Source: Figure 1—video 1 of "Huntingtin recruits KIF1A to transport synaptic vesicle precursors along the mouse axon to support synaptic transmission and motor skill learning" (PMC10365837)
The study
The authors grow mouse embryonic cortical and striatal neurons in three-compartment microfluidic devices and ask whether phosphorylation of the huntingtin protein at serine 421 affects axonal transport of synaptic vesicle precursors and synaptic function.

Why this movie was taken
It is the wild-type example for the vesicle release assay. Cortical neurons carry VGLUT1-pHluorin, a vesicular glutamate transporter fused to a pH-sensitive GFP that is dim inside acidic vesicles and brighter when exposed to neutral pH outside. The cortical (presynaptic) chamber was treated with 4AP-bicuculline at about day 10–12 in culture; this recording is after that treatment. Single greyscale panel. Printed labels: axonal channels with cortical axons (top), synaptic chamber (middle), dendritic channels with striatal dendrites (bottom), and arrows marked "Exocytosis event". The labels are overlays. The methods give one image every 200 ms for 1 min; no clock is printed, and which post-treatment recording this is, and its playback speed, are not stated. Scale bar 50 µm.

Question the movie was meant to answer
Does VGLUT1-pHluorin fluorescence change in the synaptic chamber after stimulation, and if so where and how often?

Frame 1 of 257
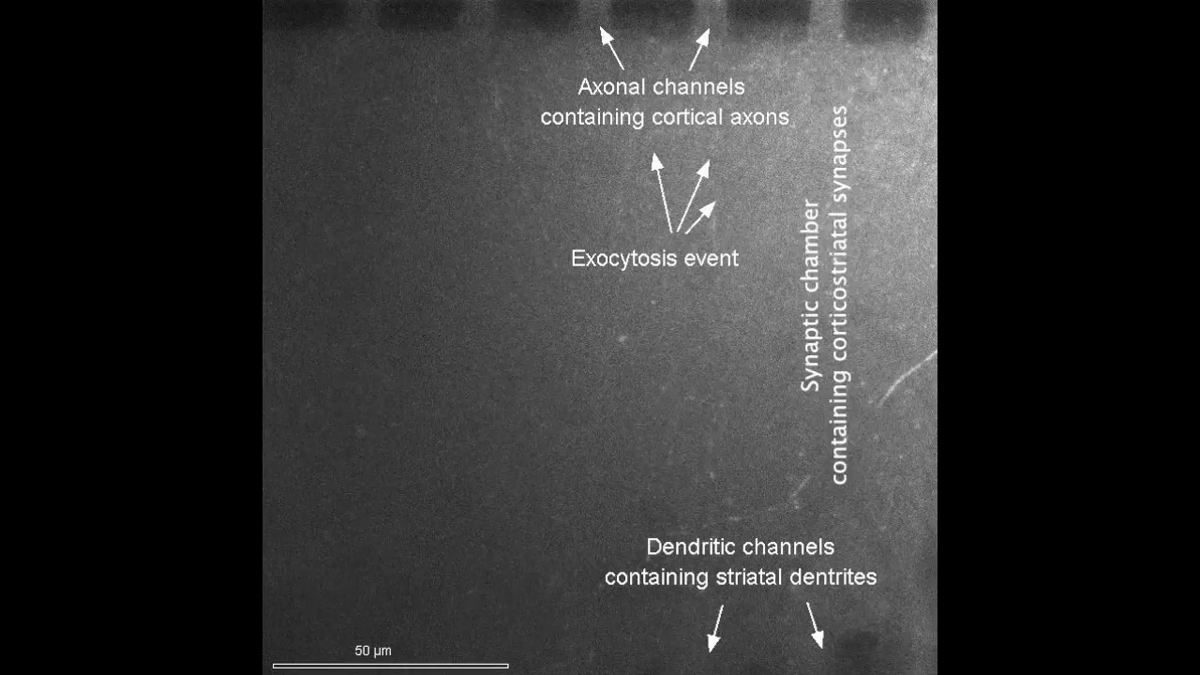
The presynaptic side of a rebuilt corticostriatal circuit is being filmed. Cortical axons leave the channels at the top and enter the synaptic chamber, where they can contact striatal dendrites growing in from the opposite channels. In glutamatergic boutons generally, a proton pump keeps the vesicle lumen acidic, which powers glutamate loading and quenches the pHluorin on VGLUT1. When a spike opens calcium channels and a vesicle fuses, its lumen meets neutral medium and the reporter brightens; endocytosis and reacidification then dim it, typically over seconds or longer. 4AP, which blocks potassium channels, and bicuculline, which blocks GABA-A receptors, were applied to the cortical chamber to raise firing, so the test is whether that drives fusion at distant axon terminals.

At this moment most of the reporter appears quenched: the chamber shows only a diffuse haze and sparse, faint puncta, and no distinct bright spot stands out at the sites marked for exocytosis. One stretch of neurite, probably a cortical axon, is brighter along its length, with a fainter, broken stretch nearer the dendritic channels. This continuous signal could be VGLUT1-pHluorin already on the plasma membrane or simply high expression. A single frame cannot show whether any punctum is a fusion event, so this is the baseline for later changes.

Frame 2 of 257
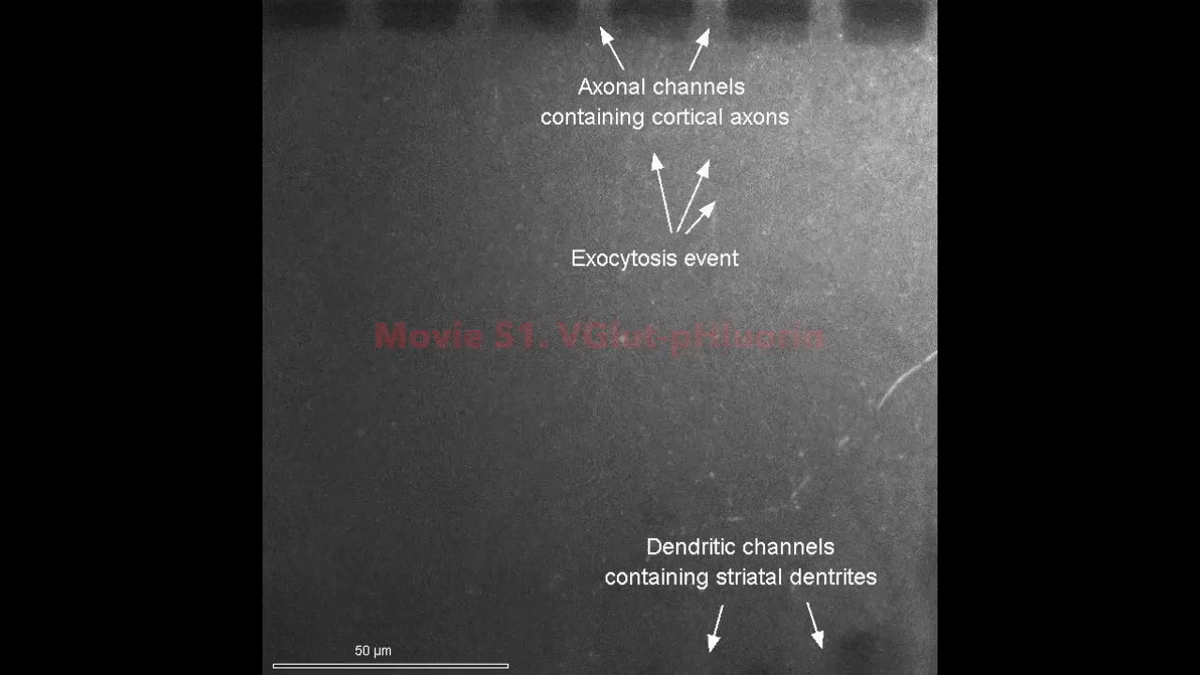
The cortical terminals show no detectable new vesicle fusion over this single step. The same sparse VGLUT1-pHluorin puncta persist in place at similar brightness, and no distinct spot has appeared at the marked exocytosis sites. The largest change is in the overlays, since one label has gone and a title is fading in.

Where that label had been, a short bright segment is now uncovered between the bright neurite and the broken stretch nearer the dendritic channels, so the three may belong to one process, probably a cortical axon crossing the chamber and dipping in and out of focus. The segment was hidden before, so it cannot be counted as exocytosis.

Puncta that hold steady could be reporter stranded on the bouton surface or in compartments that are not very acidic. One quiet step says little about release rate, because fusion at individual boutons is generally intermittent even when firing is raised.

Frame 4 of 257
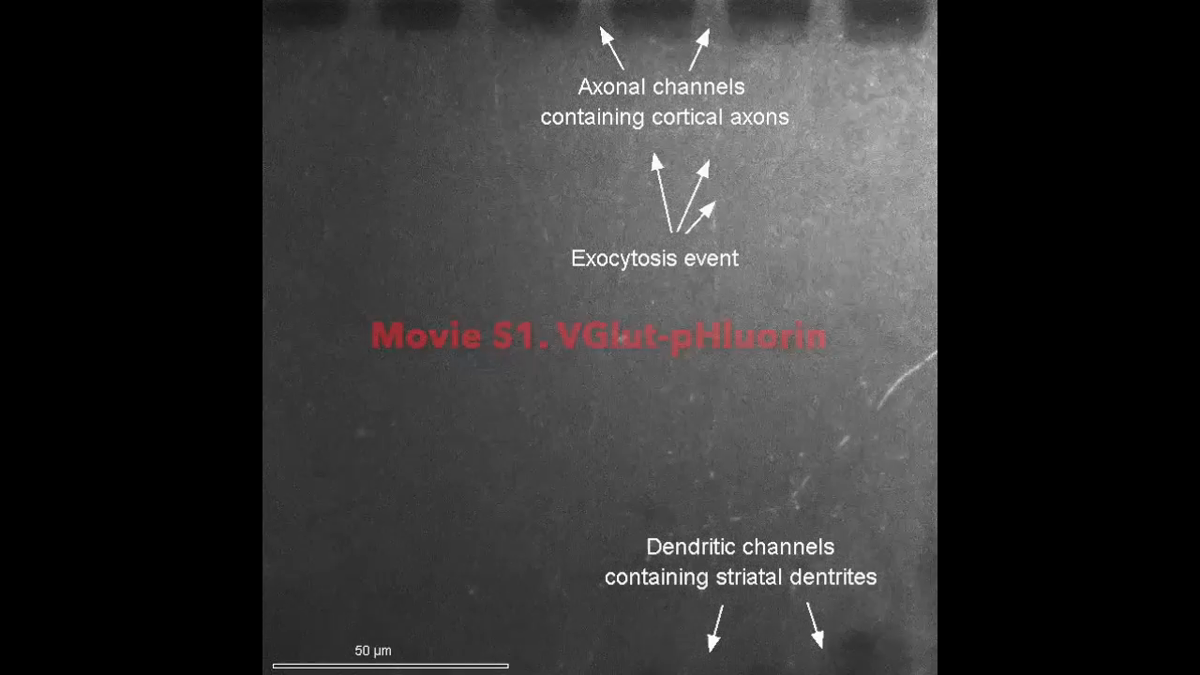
The cortical terminals still show no resolvable vesicle fusion. No punctum brightens and stays bright through these frames, at the marked exocytosis sites or elsewhere in the synaptic chamber, and the bright neurite and broken stretch near the dendritic channels keep their pattern. The background grain becomes smoother, probably through video compression, so small differences in faint puncta cannot be read as changes in VGLUT1-pHluorin exposure.

A few faint streaks lie below the axonal channels, running roughly along the direction in which axons would enter. They are probably cortical axons carrying little unquenched reporter, though nothing here identifies them. The persistent puncta, including one under the title, fit a standing pool of reporter better than vesicles fusing at this moment. So 4AP-bicuculline has not produced visible synchronous release across the chamber in this short window; scattered single fusions could still lie below the haze.

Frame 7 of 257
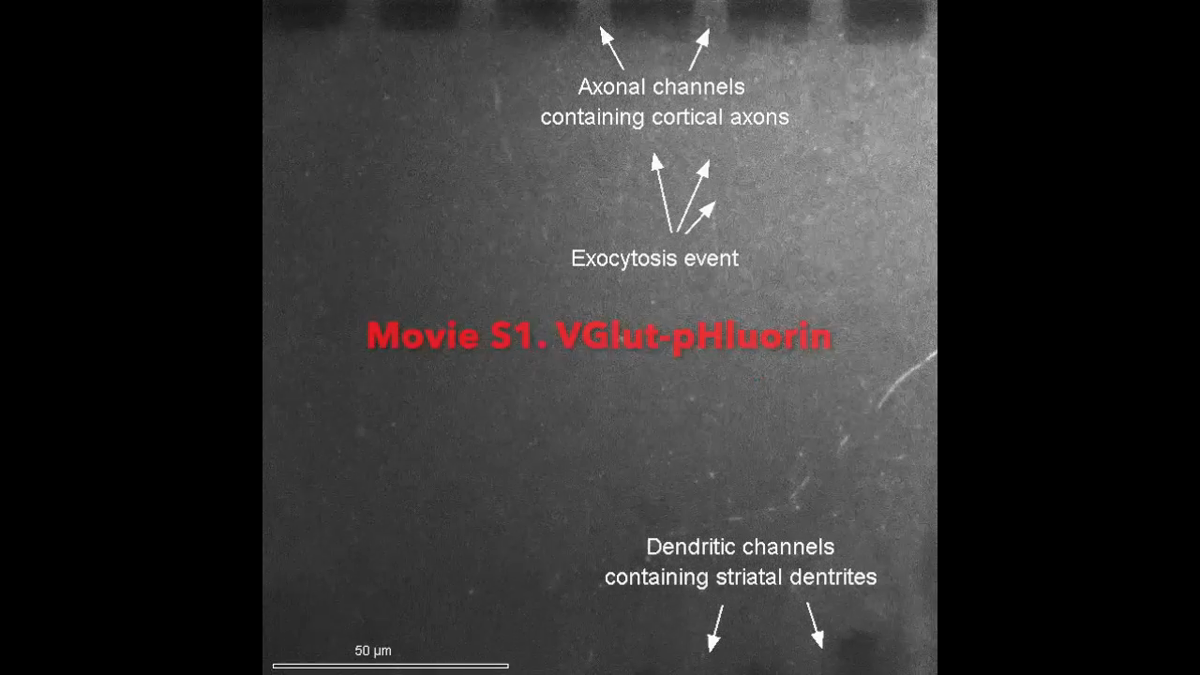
The cortical terminals remain quiet, with no vesicle fusion that can be told apart from noise. A faint punctum beside the exocytosis label shows for a frame or two and is lost again, but it is no stronger than the surrounding grain, so it does not count as release. The places the arrows point to gain no lasting VGLUT1-pHluorin signal.

The streaks below the axonal channels now stay in the same places from frame to frame and stand out slightly more as the image sharpens. That makes them more likely to be real processes, probably cortical axons, than noise; their clearer outline need not mean more reporter is exposed. The bright neurite near the dendritic side also holds steady, as expected of a standing reporter pool rather than a burst of fusion.

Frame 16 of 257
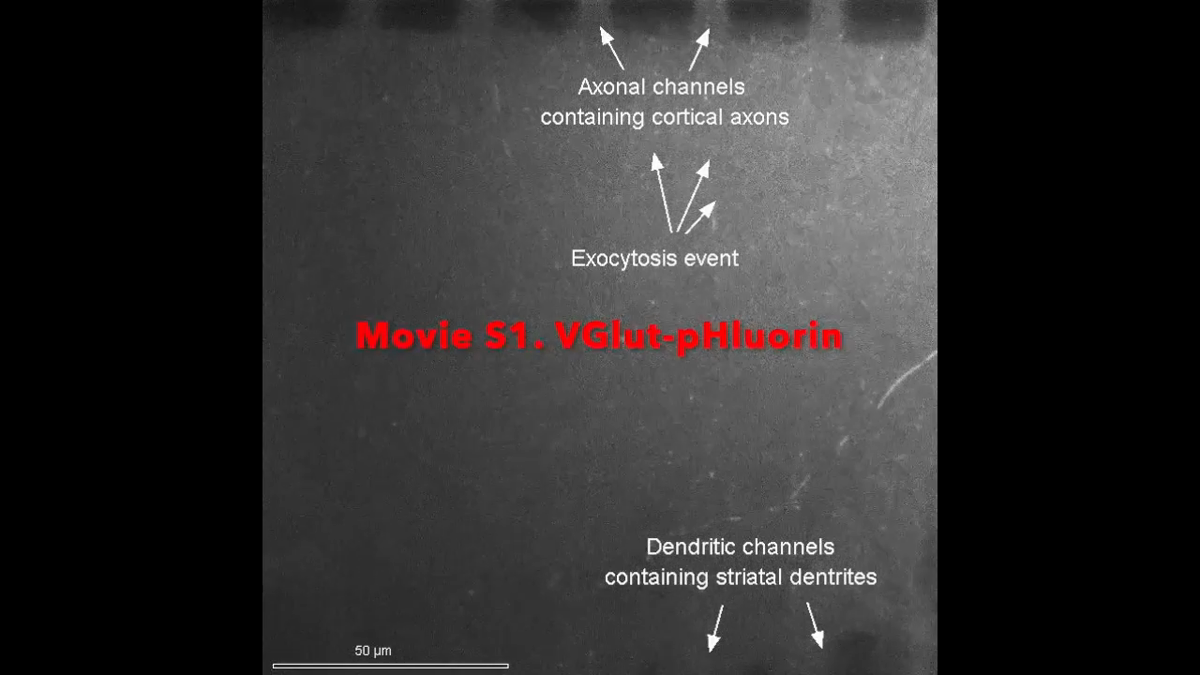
A cortical terminal gives the first clear candidate for release, well away from the arrows. A compact VGLUT1-pHluorin spot switches on late in this interval about 4 µm below the wall between two axonal channels, roughly 45 µm from the shortest exocytosis arrow. It is absent through most of the interval, rises within about two frames and is still on at the end. That is what a fixed bouton should show when vesicle lumens open to neutral medium. A particle landing there, or a few reporter molecules switching on, could look the same.

A faint elongated signal lies beside the shortest arrow. It could be a stretch of axon with a little exposed reporter, so it is a site to watch. The streaks below the axonal channels sharpen and fade with the background grain, which points to compression rather than reporter cycling. The bright neurite and the broken stretch keep their pattern, as a standing pool would. Any fusion so far is local and does not recruit the chamber.

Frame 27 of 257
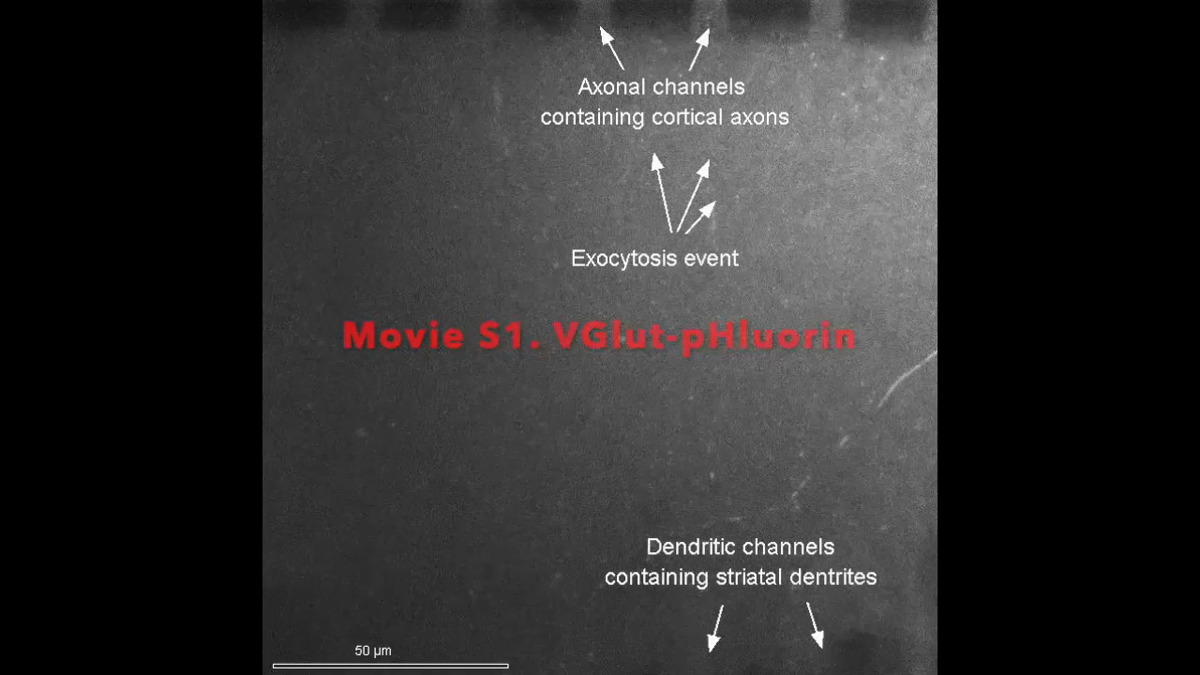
Several cortical terminals are now probably exposing VGLUT1-pHluorin at once, all on the axonal side of the chamber. The spot below the channel wall stays lit in place throughout. In the second half of the interval two more compact spots switch on within 15 µm of it, one frame apart, and both are lit at the end. Each goes from baseline to full strength in about one frame, as fusion at a fixed bouton would. The near-coincidence would suit boutons driven by the same burst of firing, but with one pair, chance is just as possible, and neither spikes nor a shared axon is visible.

The arrowed sites stay dark. The faint elongated signal beside the shortest arrow is still in place, which favours a stretch of axon with standing exposed reporter. The streaks below the axonal channels soften and return with the grain, and the central punctum and bright neurite persist. Most of the vesicle pool therefore probably stays acidic and quenched while a few separate sites light up.

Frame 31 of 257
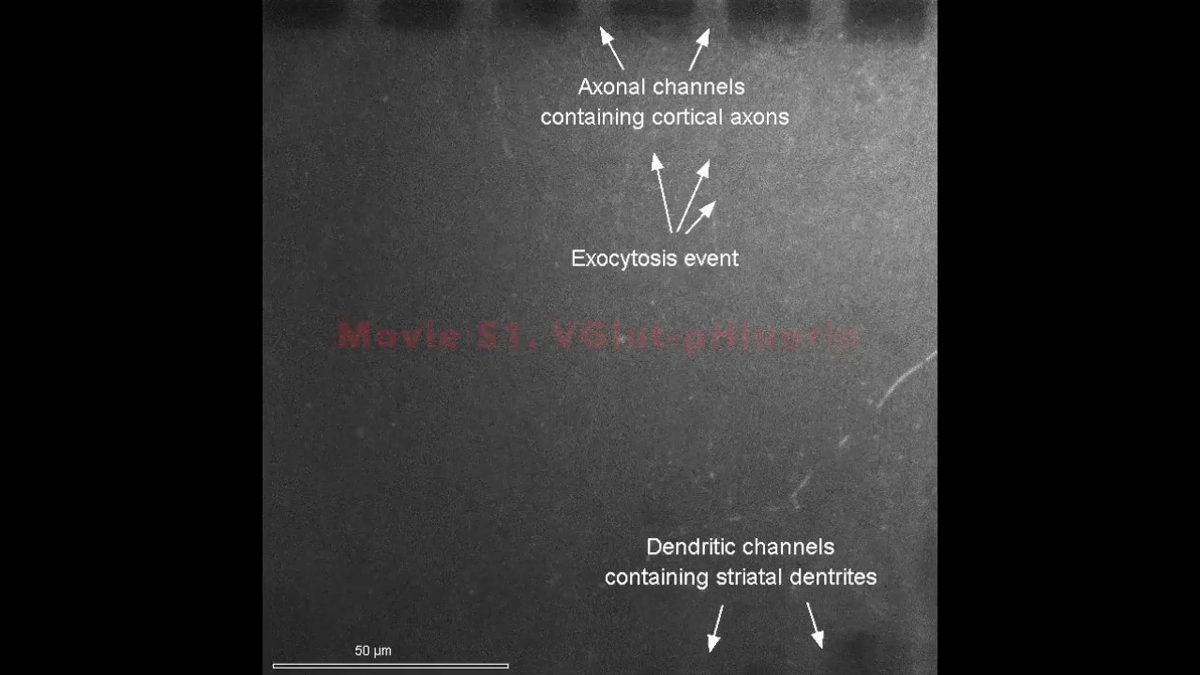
The active terminals below the axonal channels go dark almost together. The two spots that had lit most recently disappear within about two frames of each other, and the longer-lived one below the channel wall follows a frame or so later, each falling back to baseline in one or two frames. Retrieval and reacidification would remove the signal, but in other neurons single synaptic vesicles reacidify with time constants of about 0.5-1 s (cited in PMC4117485). If frames are 200 ms apart, these losses are steeper than that. Bleaching or blinking of a few reporter molecules, or loss of focus, therefore has to stay open.

The arrowed sites remain dark, and the faint signal beside the shortest arrow is harder to make out, by no more than the flicker of the haze. Two short streaks below the axonal channels line up end to end, probably one cortical axon moving in and out of focus. The central punctum stays put as the title fades, so it belongs to the culture and fits a standing pool of unquenched reporter.

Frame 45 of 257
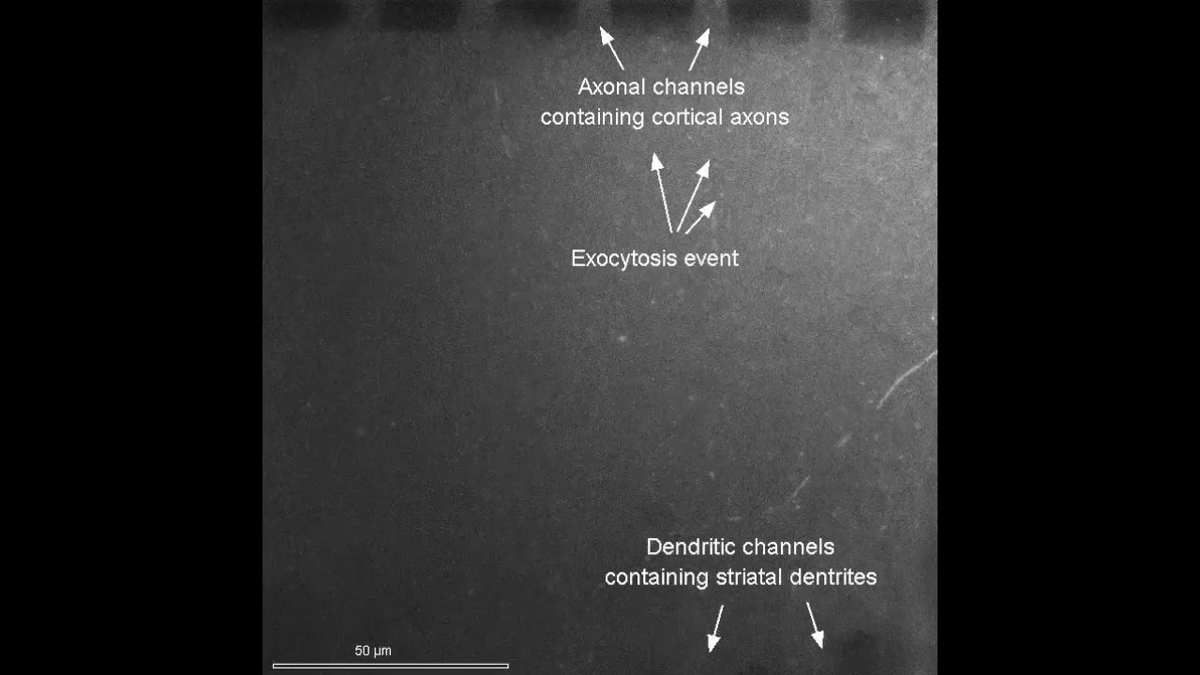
A cortical terminal at an arrowed site now gives a clear candidate release. A compact VGLUT1-pHluorin spot switches on about 1.5 µm beyond the tip of the shortest exocytosis arrow early in this interval. It reaches full strength within about two frames, holds in place, and has begun to weaken by the end. An abrupt rise, a fixed position and then a decline are what fusion followed by loss of surface reporter should produce. The authors' label suggests they read it the same way, though the label is not independent proof.

Two other sites join in. The spot below the channel wall lights again at its original position, so that site has been active twice. A further spot switches on at the edge of the field about 7 µm above the bright neurite and is still lit. The central punctum, now free of the title, stays put and is nearly twice as wide as these spots, which fits a standing reporter pool or debris better than fresh fusion.

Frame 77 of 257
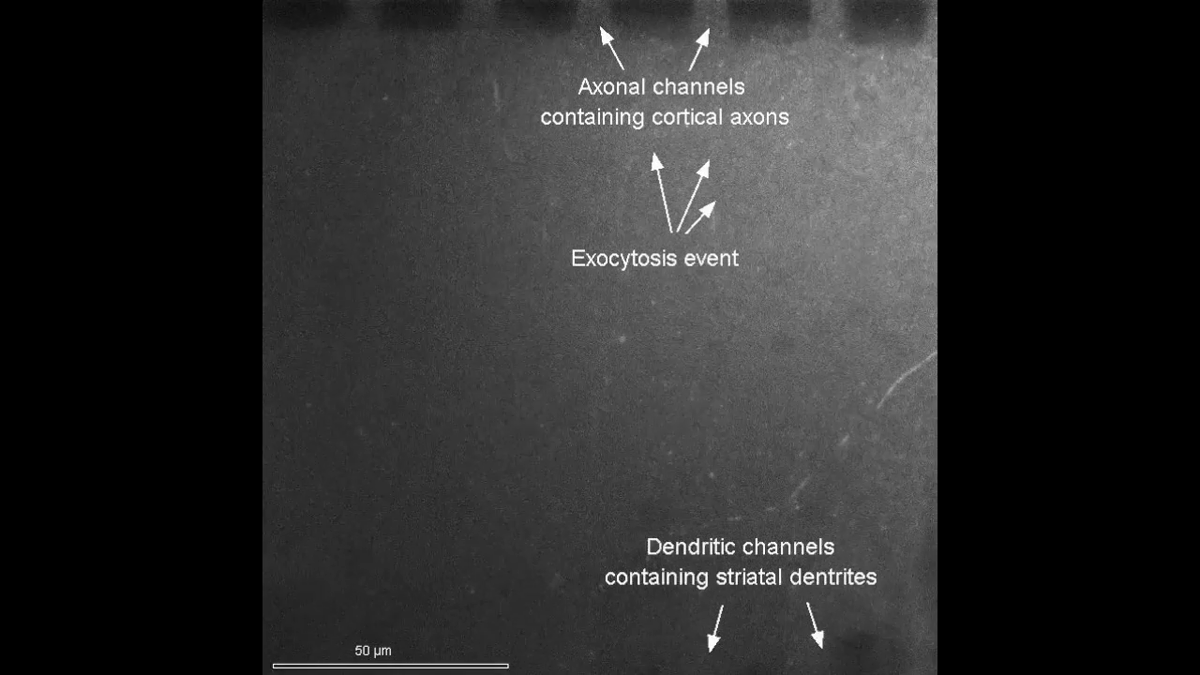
Two terminals now lose their VGLUT1-pHluorin signal while another takes it up. The spot at the tip of the shortest exocytosis arrow, already weaker, drops to baseline within the first few frames. The spot above the bright neurite does the same, after eight frames at a fixed place, so it was more than a single-frame blink. These falls fit reporter being retrieved and reacidified or spreading along the membrane, but they happen in one or two frames, as bleaching or blinking of a few molecules also would.

A new spot lights about 6 µm below the wall of the axonal channels, to the left of the label, and goes out about a dozen frames later. A weaker glow comes up farther along the same side past midway. The spot below the far channel wall stays lit throughout, so exposure can last far longer at one site than another. The bright neurite keeps its shape but stands out about a fifth less than at the start as the haze also dims, most simply through bleaching.

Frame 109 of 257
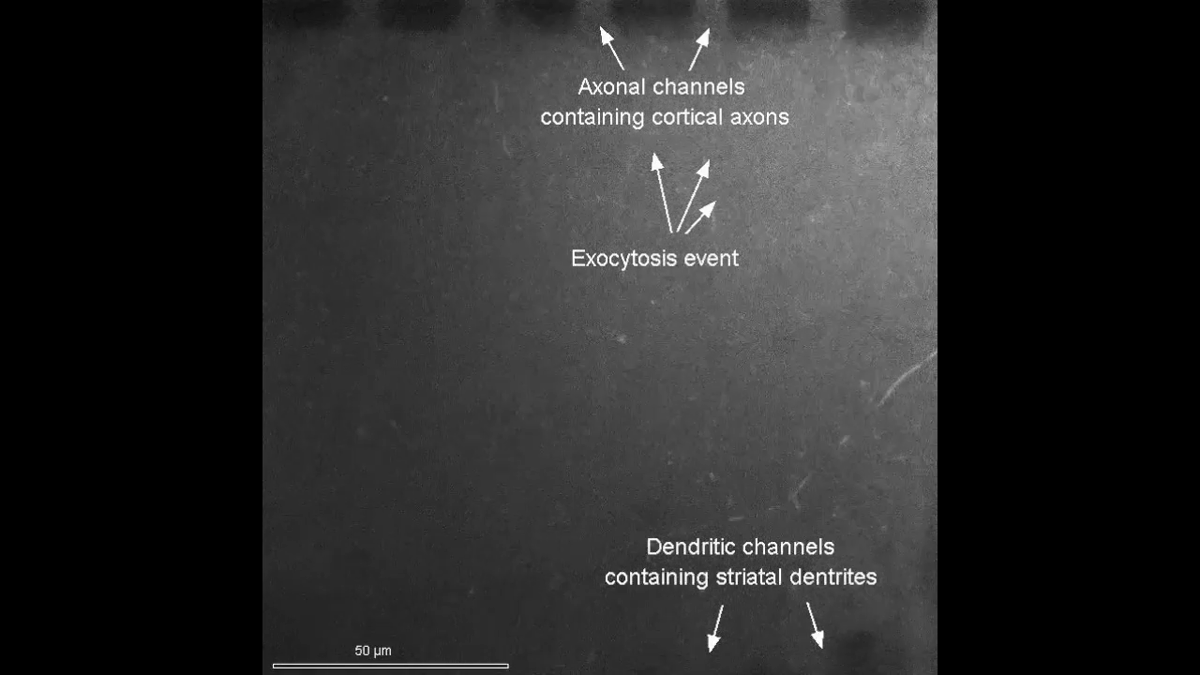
Cortical terminals keep giving separate candidate releases on the axonal side of the chamber. A compact VGLUT1-pHluorin spot switches on early in this interval about 12 µm from the long-lived site below the channel wall, reaches full strength in about one frame, and stays lit to the end. The long-lived site is still on but weaker. Several shorter spots, three or four frames each, light at other places, one of them close to the channel wall near the end. Brief and lasting signals side by side could reflect boutons that differ in how many vesicles fuse or how fast reporter leaves. Brief spots nearest the noise may not be release at all.

The arrow tips stay dark. The bright neurite regains a crisp outline and the streaks return in the same places, so their blurring was compression, yet the neurite stands out about a quarter less than at the start, which still points to bleaching. The central punctum holds its brightness, in line with a standing pool of unquenched reporter.

